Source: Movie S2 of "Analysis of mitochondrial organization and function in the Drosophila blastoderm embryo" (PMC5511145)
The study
The authors image mitochondria in living and fixed early Drosophila embryos, in which nuclei divide at the cortex of a shared cytoplasm, and study mitochondrial distribution, movement and function. They call each nucleus with its surrounding cytoplasm, organelles and plasma membrane a "syncytial cell".

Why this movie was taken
It follows a marked group of mitochondria over two division cycles. The embryo expresses Mito-PAGFP (nanos-Gal4 driver), a mitochondrially targeted GFP that fluoresces after 405 nm activation. One whole syncytial cell was activated in interphase of nuclear cycle (NC) 11; in the corresponding figure, neighbours were also partly activated. Nuclei and membranes are not labelled. Single confocal panel, Mito-PAGFP intensity in rainbow pseudocolour. Drawn outlines are measurement regions: red, the activated NC11 cell; yellow, its daughter cells in NC12; cyan, those in NC13. Printed clock 0.00 to 20.16 min, 47 frames. The bar in the frames reads 5 µm (the legend says 10 µm).

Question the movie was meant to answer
Where do the photoactivated mitochondria of one syncytial cell go as the cycles proceed?

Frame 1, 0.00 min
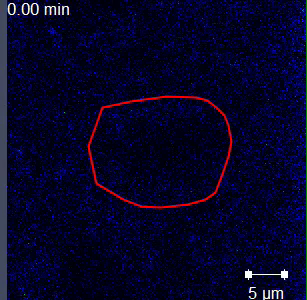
This is the cortex of a fly embryo in its syncytial blastoderm stage, when nuclei divide almost in step, every ten minutes or so, without full cytokinesis. Each nucleus organises its own cytoplasm through its centrosomes, microtubules and actin cap. Plasma membrane furrows between neighbours stay short in interphase (1 to 3 µm) and deepen in metaphase (6 to 9 µm), then regress (PMC4359736), so every syncytial cell stays open to the yolk-filled interior below. Mitochondria supplied by the mother could therefore, in principle, drift into neighbouring territories. In other studies they ride microtubules by kinesin and dynein, which could instead hold them near their own nucleus and share them between its daughters. Marking one cell's mitochondria and following them through two divisions tests how far this open cytoplasm behaves as if it were compartmentalised.

At this moment the embryo is in interphase of NC11, and its Mito-PAGFP is still essentially dark: the signal is only scattered, near-noise speckle, no stronger inside the outlined cell than around it, so activation has not yet taken visible effect. The mitochondria are surely present but unseen. The outlined cell's centre is slightly emptier than its surroundings, probably because the nucleus excludes mitochondria, though at this signal level that is tentative. This dim state is the baseline for judging later spread.

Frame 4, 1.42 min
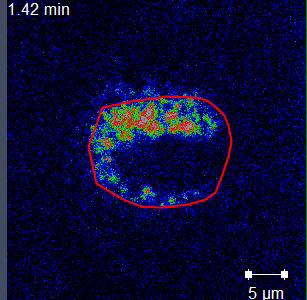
The 405 nm light has now switched on the Mito-PAGFP already sitting in the mitochondria of this one syncytial cell. Nothing rises above background at 0.91 min, yet by 1.42 min the cell's mitochondria shine. That jump reports photoconversion of existing protein, not new synthesis or mitochondria arriving.

The marked mitochondria form clumps in a partial ring around a dark centre, which supports the earlier guess that the nucleus excludes them. Clustering close around the nucleus would fit mitochondria held on centrosomal microtubules, though this movie labels neither. The ring is lopsided: mitochondria are dense along one side of the nucleus, sparse on the opposite side and nearly missing on one flank. They may really be uneven there, but uneven activation or a tilted optical section could give the same picture.

Faint signal just beyond the outline, next to the densest side, probably reflects partly activated neighbouring mitochondria rather than escape. Later spread should therefore be judged against this frame, not the dark one.

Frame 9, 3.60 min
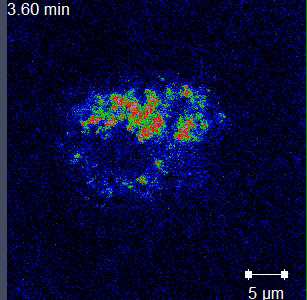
The marked mitochondria stay together as one group around the nucleus, but they are closing in on the excluded zone. The zone first keeps its width, then narrows from about 2.3 min as the dense bank approaches the sparse far rim, and by 3.16 to 3.60 min it has lost roughly 40% of its width. Over the same time the bank breaks into separate clumps with gaps between them, and small clumps and faint signal creep into the formerly dark centre, chiefly toward the open flank.

This is probably mitosis beginning. In fly syncytial embryos the nucleus gives way to a compact spindle wrapped in membranes, which still keeps organelles out, and centrosomal microtubules reorganise around it. With neither nucleus nor spindle labelled, a shift in focal plane remains a real alternative, especially as the group's marked area also starts to grow, as if some mitochondria were rising into the section.

The mitochondria stay dense on one side and sparse on the other, so they have not mixed evenly around the nucleus in two minutes. Their faint fringe has widened only slightly, with no distinct group moving off into neighbouring territory, which favours retention so far.

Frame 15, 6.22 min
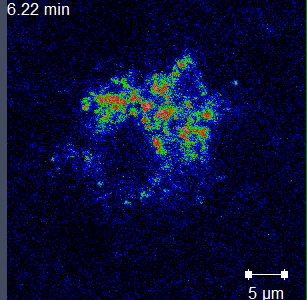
The activated cell is probably finishing its NC11 division, because marked mitochondria now fill the middle and open half of the once elongated excluded zone. Between about 3.6 and 4.9 min the dense bank pushes across it as a thick column toward the sparse far rim. A smaller, rounder dark zone is left at the end away from the open flank, and it enlarges through 6.22 min. This is the pattern expected if the spindle gives way in the middle and a daughter nucleus re-forms and swells. No second zone is enclosed beyond the column, perhaps because too few marked mitochondria lie there to outline one. A small gap in the outer part of the group at 6.22 min is too brief to call a territory.

The total signal also rises, to nearly half above its level just after activation by 4.47 min, then levels off. Activation was already over, so some marked mitochondria probably rose into the section. Reorganising microtubules could carry mitochondria across, but local flow or changing depth could too; in cultured mammalian cells mitochondria shed their motors in metaphase (PMC8077471).

The group stays together, but its share is lopsided: the rim away from the column keeps only sparse clumps, and only isolated specks lie beyond the mass.

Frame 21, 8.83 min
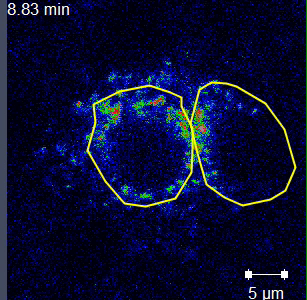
The marked mitochondria have sorted around what are now NC12 daughters, very unequally. One daughter gains a nearly closed ring: the sparse flank fills by about 7.97 min and the far edge by 8.40 min, while its dark zone grows by about 70% in area from 6.66 min, as a swelling nucleus would. The other carries them mainly along the border with its sister, plus a few specks on its rim; in this plane the first outline holds roughly half of the signal and the second about a quarter. Between the two, the loose mass tightens into a narrow band straddling the border, probably squeezed between two expanding nuclei and their microtubule arrays, perhaps with a furrow between them. None of these is labelled. The dark zone and the border band also shift together toward the sister, so the mitochondria move with their territory.

The bias probably reflects the lopsided start: mitochondria follow whichever nucleus they lie near, without prior mixing. Clumps outside both outlines may be partly activated neighbours, so they do not prove escape. The overall dimming could reflect thinning, bleaching or movement out of the section.

The small gap at 6.22 min has closed, so it was not the second territory.

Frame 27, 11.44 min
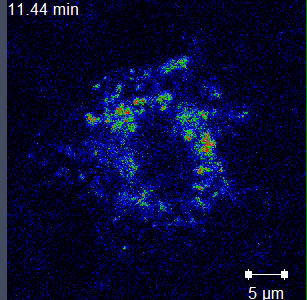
The marked mitochondria are closing in around the better-supplied NC12 daughter, which is probably entering its next mitosis. Its excluded zone begins to lengthen by 9.27 to 9.70 min. By 10.14 min the flank away from the sister has moved inward while the border flank stays put, and the zone is about a quarter narrower than at 8.83 min by 10.58 min and stays narrow through 11.44 min. It has turned from round to elongated, nearly twice as long as wide, parallel to the border with its sister. An excluded zone that loses width but not length would fit a round nucleus being replaced by a spindle, with mitochondria lining its sides and kept out of it, much as the NC11 zone narrowed before it divided. The step at 10.14 min could also be a change of focal depth, since the outer flank becomes broader and more diffuse at the same time.

The mitochondria stay with their territory. The border band thickens and breaks into clumps, with a small fringe reaching toward the sister, but the sister's far side holds only a few specks. Inheritance therefore remains unequal, and no second pair of territories has formed yet.

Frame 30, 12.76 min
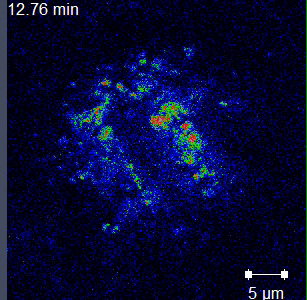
The better-supplied NC12 daughter is probably well into mitosis, its marked mitochondria now lying as two banks along a long excluded zone rather than in a ring. Between 11.88 and 12.32 min the rim at one end of this zone thins out, and over the whole interval its long axis tilts, with both banks tilting alongside. The opposite end stays loosely capped by small clumps. That progressive, shared reorientation fits a spindle turning or lengthening with mitochondria kept along its sides, and is harder to explain by focus alone, although rim mitochondria leaving the section could still account for the open end.

The denser bank gathers into a few compact, bright clumps, while the other stays patchy and draws out into a thin line along the excluded zone, as if pressed against its edge. The mitochondria remain unevenly distributed. No band has crossed the middle of the excluded zone, so two NC13 territories are not yet evident, and only scattered clumps lie away from the group.

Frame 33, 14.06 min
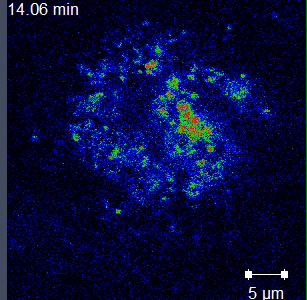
The better-supplied NC12 daughter is probably leaving mitosis, its long mitochondria-free zone giving way to rounder territories. From 13.19 min the end nearer the loosely capped rim broadens and rounds up; by 13.63 to 14.06 min patchy mitochondria fill in across the middle and much of the other end, leaving only a small gap there. That repeats the filling of the NC11 zone at about 4 min and would fit a spindle disassembling and a nucleus re-forming at one end, but the second nuclear territory is still only suggested.

The denser bank first parts into two masses; the one beside the rounding zone then loosens while the other compacts along the border with the sister. On the sister's side, a sparse arc of mitochondria now partly encloses another dark zone, appearing mostly between 13.63 and 14.06 min. The whole group's marked area grows by about a quarter from 12.76 min without becoming dimmer on average, as the signal also grew in the NC11 division. Spreading alone should dilute it, so mitochondria probably rise into the section, and the arc may be among them. The sister's share may therefore be larger than the few specks seen earlier implied. The group spreads wider but stays cohesive.

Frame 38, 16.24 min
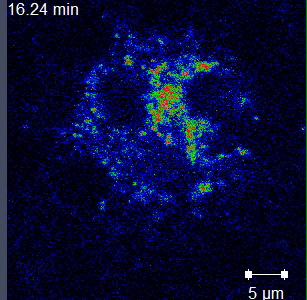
The marked mitochondria are sorting around nuclei that are probably re-forming in NC13. The better-supplied NC12 daughter now seems to have given rise to two territories: its rounded zone clears and gains a beaded rim by 15.37 min, while mitochondria at the other end outline a second zone. That zone keeps a faint haze inside, perhaps because its nucleus is smaller or lies out of plane, but its persistence strengthens the second territory only suggested at 14.06 min.

On the sister's side, the dark zone also persists and widens, so at least one descendant there has marked neighbours. Its outer rim fades by 16.24 min, and a second territory on that side is not clear.

The dense mass lengthens, parts into two by 15.37 min, then settles as a column and trailing strand between these zones. As in NC12, mitochondria are probably squeezed between expanding nuclei and their microtubule arrays. Inheritance stays unequal, but the group remains together, with only specks beyond it.

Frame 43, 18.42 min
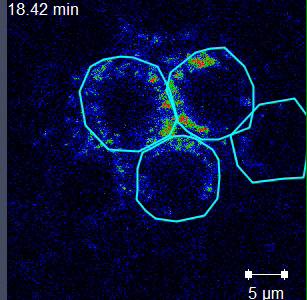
The marked mitochondria now line the NC13 territories, their central mass reduced to a seam where three cells meet. From 16.68 to 17.55 min the dense material shifts along the border column toward this junction and the trailing strand folds in beside it. By 18.42 min it has thinned into three short arms, one along each shared border. Expanding nuclei and their microtubules probably squeeze mitochondria into these gaps, perhaps with furrows rising between them, though weaker signal could also mean bleaching or loss from the section.

The better-supplied NC12 daughter's hazy second zone clears into a round dark centre with a thin, patchy rim, which supports a growing nucleus or one rising into plane. The authors' outlines place a fourth territory on the sister's side, the one I could not identify, but it holds almost no marked mitochondria, only about 2% of the signal in this plane. The four probable granddaughters therefore inherit very unequal shares, yet most of the signal stays within or along three of them, and no distinct group leaves.

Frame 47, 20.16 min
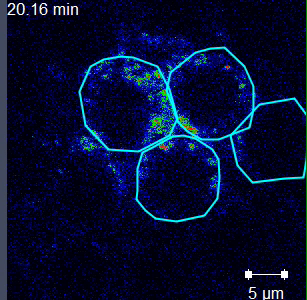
The NC13 territories keep rearranging their inherited mitochondria. The seam on the border between a descendant of the better-supplied NC12 daughter and a descendant of its sister shifts to one side: by 18.85 min its clumps lie mostly within the better-supplied daughter's descendant. By 19.73 to 20.16 min they have parted into a cluster along that territory's rim and a looser mass near the three-cell junction. Microtubule-based pulling toward one nucleus could do this, as could a small nuclear shift or tilt, since the drawn outlines stay fixed. That territory's dark zone keeps about the same width but drifts away from the seam, which fits a shift of the nucleus and gives no sign of mitosis.

In the adjoining territory, on the sister's side, the bright patch on the rim away from the junction disperses by 19.73 min, through spreading or leaving the section. That territory's signal falls by nearly half from 18.42 min while its neighbour's hardly changes, so dimming or loss from the plane matters more than transfer across the border. The fourth territory remains nearly unmarked.

After two divisions, most visible marked mitochondria still surround descendants of the activated cell, in very unequal shares. That supports local retention without full cell boundaries, though a single plane, dimming and partly activated neighbours cannot exclude minor exchange.

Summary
In the syncytial blastoderm, nuclei divide in a shared cytoplasm, yet each organises its own territory of organelles. Activation lit the NC11 cell's mitochondria between 0.91 and 1.42 min, as a lopsided ring around a dark centre that was probably the nucleus. From about 2.3 min that zone narrowed, and by 4.9 min mitochondria filled its middle and open half, leaving a rounder zone at one end, as expected when a nucleus divides. By 8.83 min they nearly encircled one NC12 daughter but mainly bordered the other. From 9.27 to 12.76 min the better-supplied daughter's excluded zone elongated, narrowed and tilted between two mitochondrial banks, as expected around a spindle, and by 14.06 min its middle had filled in turn. By 16.24 min mitochondria surrounded rounded zones and filled a dense column between them, and by 20.16 min they mostly lay in or along three of four NC13 territories. Transport or anchoring on each nucleus's microtubules probably keeps mitochondria local and passes them to its daughters, although mammalian mitochondria shed their motors in metaphase (PMC8077471), so passive partitioning is possible too. Neither microtubules nor nuclei are labelled here.

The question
The movie answers this partly. Most visible marked mitochondria stay near the descendants of the activated cell, first around one NC12 daughter and along the other (8.83 min), then in or along the NC13 territories (16.24 to 20.16 min). Inheritance is very unequal in this plane: at 20.16 min the outlines hold roughly 40%, 20%, 15% and 2% of the signal. The authors' title for the movie says mitochondria are distributed equally; this single section does not show that, and cannot rule it out for whole cells. No distinct group travels into distant cytoplasm: nearly a quarter of the signal lies outside the outlines, but almost all of it within about 5 µm, which supports local retention without complete cell boundaries. Partly activated neighbours, dimming, a single plane and unlabelled nuclei mean that minor exchange cannot be excluded, and that lineage rests on the authors' outlines.

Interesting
Mitochondrial shares are strikingly unequal. An initially lopsided ring, divided by a spindle before it mixes, could cause this. I am confident of the inequality in this plane, but not in whole cells, and uneven activation may contribute. Activating opposite sides of a nucleus, with labelled histone and full z-stacks, would test whether spindle orientation predicts the shares.

The marked signal in the plane rises by over 40% around each division (peaks near 4.5 and 14.5 min) and falls again between. Bleaching cannot raise it, so mitochondria probably move up into the section and sink back; in the authors' histone movies most mitochondria lie below the nuclei. A focus shift is the alternative. Side-view imaging of marked mitochondria through a division would decide.

Mitochondria pack into the border between probable re-forming nuclei (8.83 and 16.24 min), then thin out at a three-cell junction (18.42 min). Opposing microtubule arrays may squeeze them there, or furrows may trap them. The packing is clear but its cause is a guess. Imaging tubulin and membrane together, then acutely disrupting microtubules or actin, would separate these.

A mitochondria-free zone persists as it elongates and tilts (9.27 to 12.76 min), so membranes around the spindle, proposed as an exclusion barrier (PMC9671068), may keep mitochondria out after nuclear breakdown. I am moderately sure, since focus could contribute. Imaging mitochondria with ER and spindle markers would test it.

